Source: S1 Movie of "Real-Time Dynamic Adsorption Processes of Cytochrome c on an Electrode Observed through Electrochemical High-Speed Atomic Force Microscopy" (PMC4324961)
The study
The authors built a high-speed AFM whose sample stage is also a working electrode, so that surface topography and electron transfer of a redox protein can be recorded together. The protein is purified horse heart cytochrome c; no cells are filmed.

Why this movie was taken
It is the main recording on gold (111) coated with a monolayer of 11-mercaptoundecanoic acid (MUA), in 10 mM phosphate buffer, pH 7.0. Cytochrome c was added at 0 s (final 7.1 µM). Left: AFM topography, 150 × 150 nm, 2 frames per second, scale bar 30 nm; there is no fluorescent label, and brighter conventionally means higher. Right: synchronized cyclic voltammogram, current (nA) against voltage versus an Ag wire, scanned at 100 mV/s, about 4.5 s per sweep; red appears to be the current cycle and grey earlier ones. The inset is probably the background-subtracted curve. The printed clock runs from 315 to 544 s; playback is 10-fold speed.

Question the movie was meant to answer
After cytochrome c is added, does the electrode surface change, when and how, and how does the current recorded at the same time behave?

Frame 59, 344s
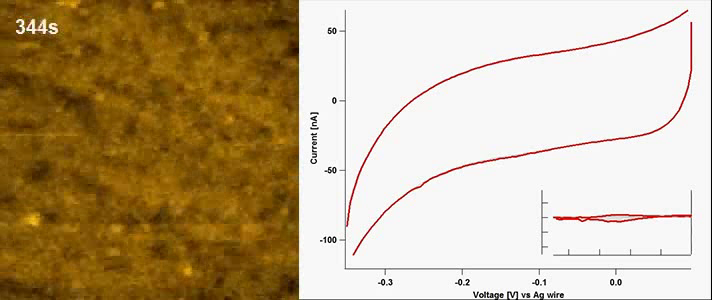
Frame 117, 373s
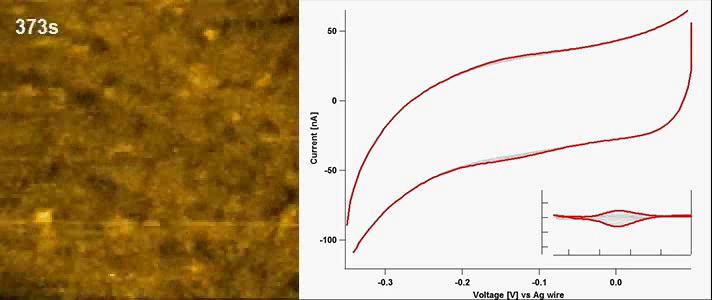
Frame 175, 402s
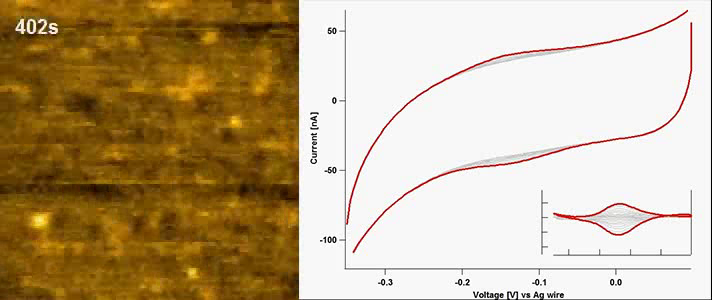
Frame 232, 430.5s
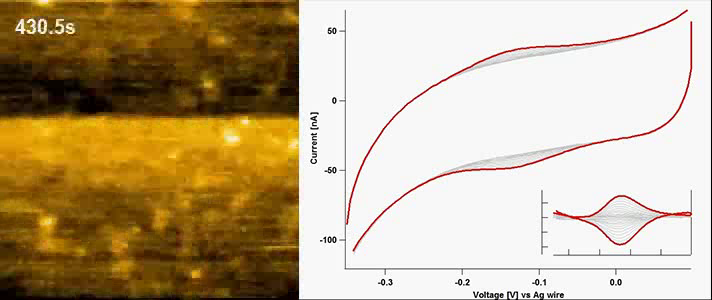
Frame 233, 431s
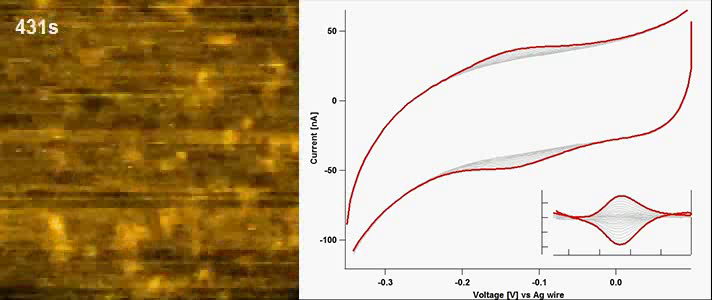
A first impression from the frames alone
Heme current runs about a minute ahead of surface roughening. Seen: humps emerge in the 324.5-334.5 s voltammograms while the topograph still looks bare. They reach about half their maximum near 404.5 s, when height spread is only about 15-20% up, and about 95% when roughness peaks (465-477 s). Established: random immobile adsorption gives greatest roughness near half coverage. Inference: much of the electroactive protein may be mobile and invisible at 2 frames per second, and roughness may appear only once crowding slows it. Alternatively, this small area fills later than the rest of the electrode, perhaps because the tip shadows it.

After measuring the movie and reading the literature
Protein current rises before the surface looks rough
In one recording, cytochrome c's electrical signal was half complete about a minute before the imaged patch was at its roughest; the authors plotted this lag and suggested the early molecules move too fast to image.

The test that would settle the cause, imaging a second area or measuring local mass or mobility, cannot be run here: there is one filling event, in one field, in one movie.

Cytochrome c was added to a gold electrode carrying a carboxylate monolayer. The authors watched a 150 nm patch while recording heme current from the whole 1.5 mm disc. The first reader noticed that the current fills in well before the patch becomes rough.

That observation is correct. The heme hump reaches half its final height at the 404.5 s update and 94% by 465-470 s. At 404.5 s brightness spread is about 20% above baseline and excess variance about one fifth of its peak; roughness peaks at 466-470 s and has largely fallen by about 485 s. All five overlapping sub-regions agree within about 20 s. Compression is not to blame: the authors' own plot puts half coverage near 421 s and peak roughness near 477 s, when coverage is about 94%. The displayed voltammogram advances every 10 s although a cycle takes 9 s, so onsets carry about 10 s uncertainty.

Immobile molecules landing at random across the whole electrode do not explain this: driven by the current, that model fails, and realistic tip broadening moves peak roughness to lower coverage.

Two explanations remain. Early protein may be electroactive but too mobile to image. Line-to-line jitter rises with the current, about a minute before transient pixel variance, and survives removal of fixed topography; mobile annexin behaves similarly. Against this, persistent features rise before transient ones and the surface is most changeable at peak roughness, which does not suit simple slowing by crowding, and the jitter stays half raised after filling, as a dirty tip might. Alternatively this patch filled late: its fill looks narrower and later than the electrode average, diffusion in 60 s covers only about 0.1 mm, and tips can remove bound protein. I put these at about 45% and 40%.

The paper already contains the finding. Fig 3A plots both curves, and the text proposes unimmobilised molecules moving too fast to image. What it leaves unaddressed is narrower: it reads the roughness peak as about half coverage although its own coverage is near saturation there, and it does not consider patch against electrode. No other movie repeats the experiment.

The result is real and already published with the same leading interpretation. The leftover contradiction is a caution about using roughness as a coverage gauge.

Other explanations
1. Area mismatch or late local filling, including tip or cantilever shadowing (about 40%, untested). Current averages a 1.5 mm disc; the image is 150 nm under the cantilever. For: at an assumed bulk D of 1.1e-6 cm2/s diffusion covers about 115 micrometres in 60 s. A logistic local fill fits the variance (R2 0.89, extra free parameters) with 10-90% width 61-81 s centred at 459-466 s, against 107-118 s centred at 404-408 s for current; local fill times with SD about 29-42 s would reconcile them. Tips can remove bound protein and block rebinding. Against: it does not by itself predict early jitter, and sub-regions show no clear filling front, though 150 nm may be too small to show one.
2. Tip broadening of immobile molecules: rejected as sole cause. In random sequential adsorption simulations (one run per tip size) 4 of 5 tip radii (1-6 nm) put peak roughness at 0.12-0.43 of saturation, the wrong direction; only 0.5 nm gave 0.59.
3. Compression, contrast or clock error (under 5%): the paper's raw roughness plot shows the same lag.
4. Cooperative growth, the authors' reading of the steep rise (about 10% as cause of the lag): clustering alters the shape of the curve but would not hide protein already counted in Gamma.

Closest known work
Nearest: PMC4324961 (opened, the source): same data, lag and mobile-molecule explanation. Left over: the size of the lag, the contradiction at the roughness peak, the timing of line jitter, and the area-mismatch alternative.
PMC6255864 (opened, passages): annexin-V HS-AFM height spectroscopy; mobile membrane-bound trimers show only as streaks before a lattice forms. Same principle; different protein, fluid membrane, no current.
PMC7496922 (opened, passages): the HS-AFM tip disrupts streptavidin-biotin binding and prevents rebinding. Supports the tip rival; no electrochemistry.
Searches on cytochrome c mobility or adsorption kinetics on carboxylate monolayers returned nothing closer.

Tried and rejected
Went against or failed: persistent variance rose before transient variance, contrary to simple crowding-induced slowing; jitter did not return to baseline after filling; bright and dark spot counts were alike early. Heme charge integrated from the drawn curves was too noisy (half at 416-426 s, one value dropping to 0.56 at 469 s), so peak height was used. Inset tracing lost lines between frames. Potential-cycle modulation of jitter: strongest period about 17 s, only weak power at 9 s, not pursued. Logistic midpoint of levelled variance hit its bound and was dropped. S4 brightness SD is contrast-rescaled, so Fig 4B was relied on.

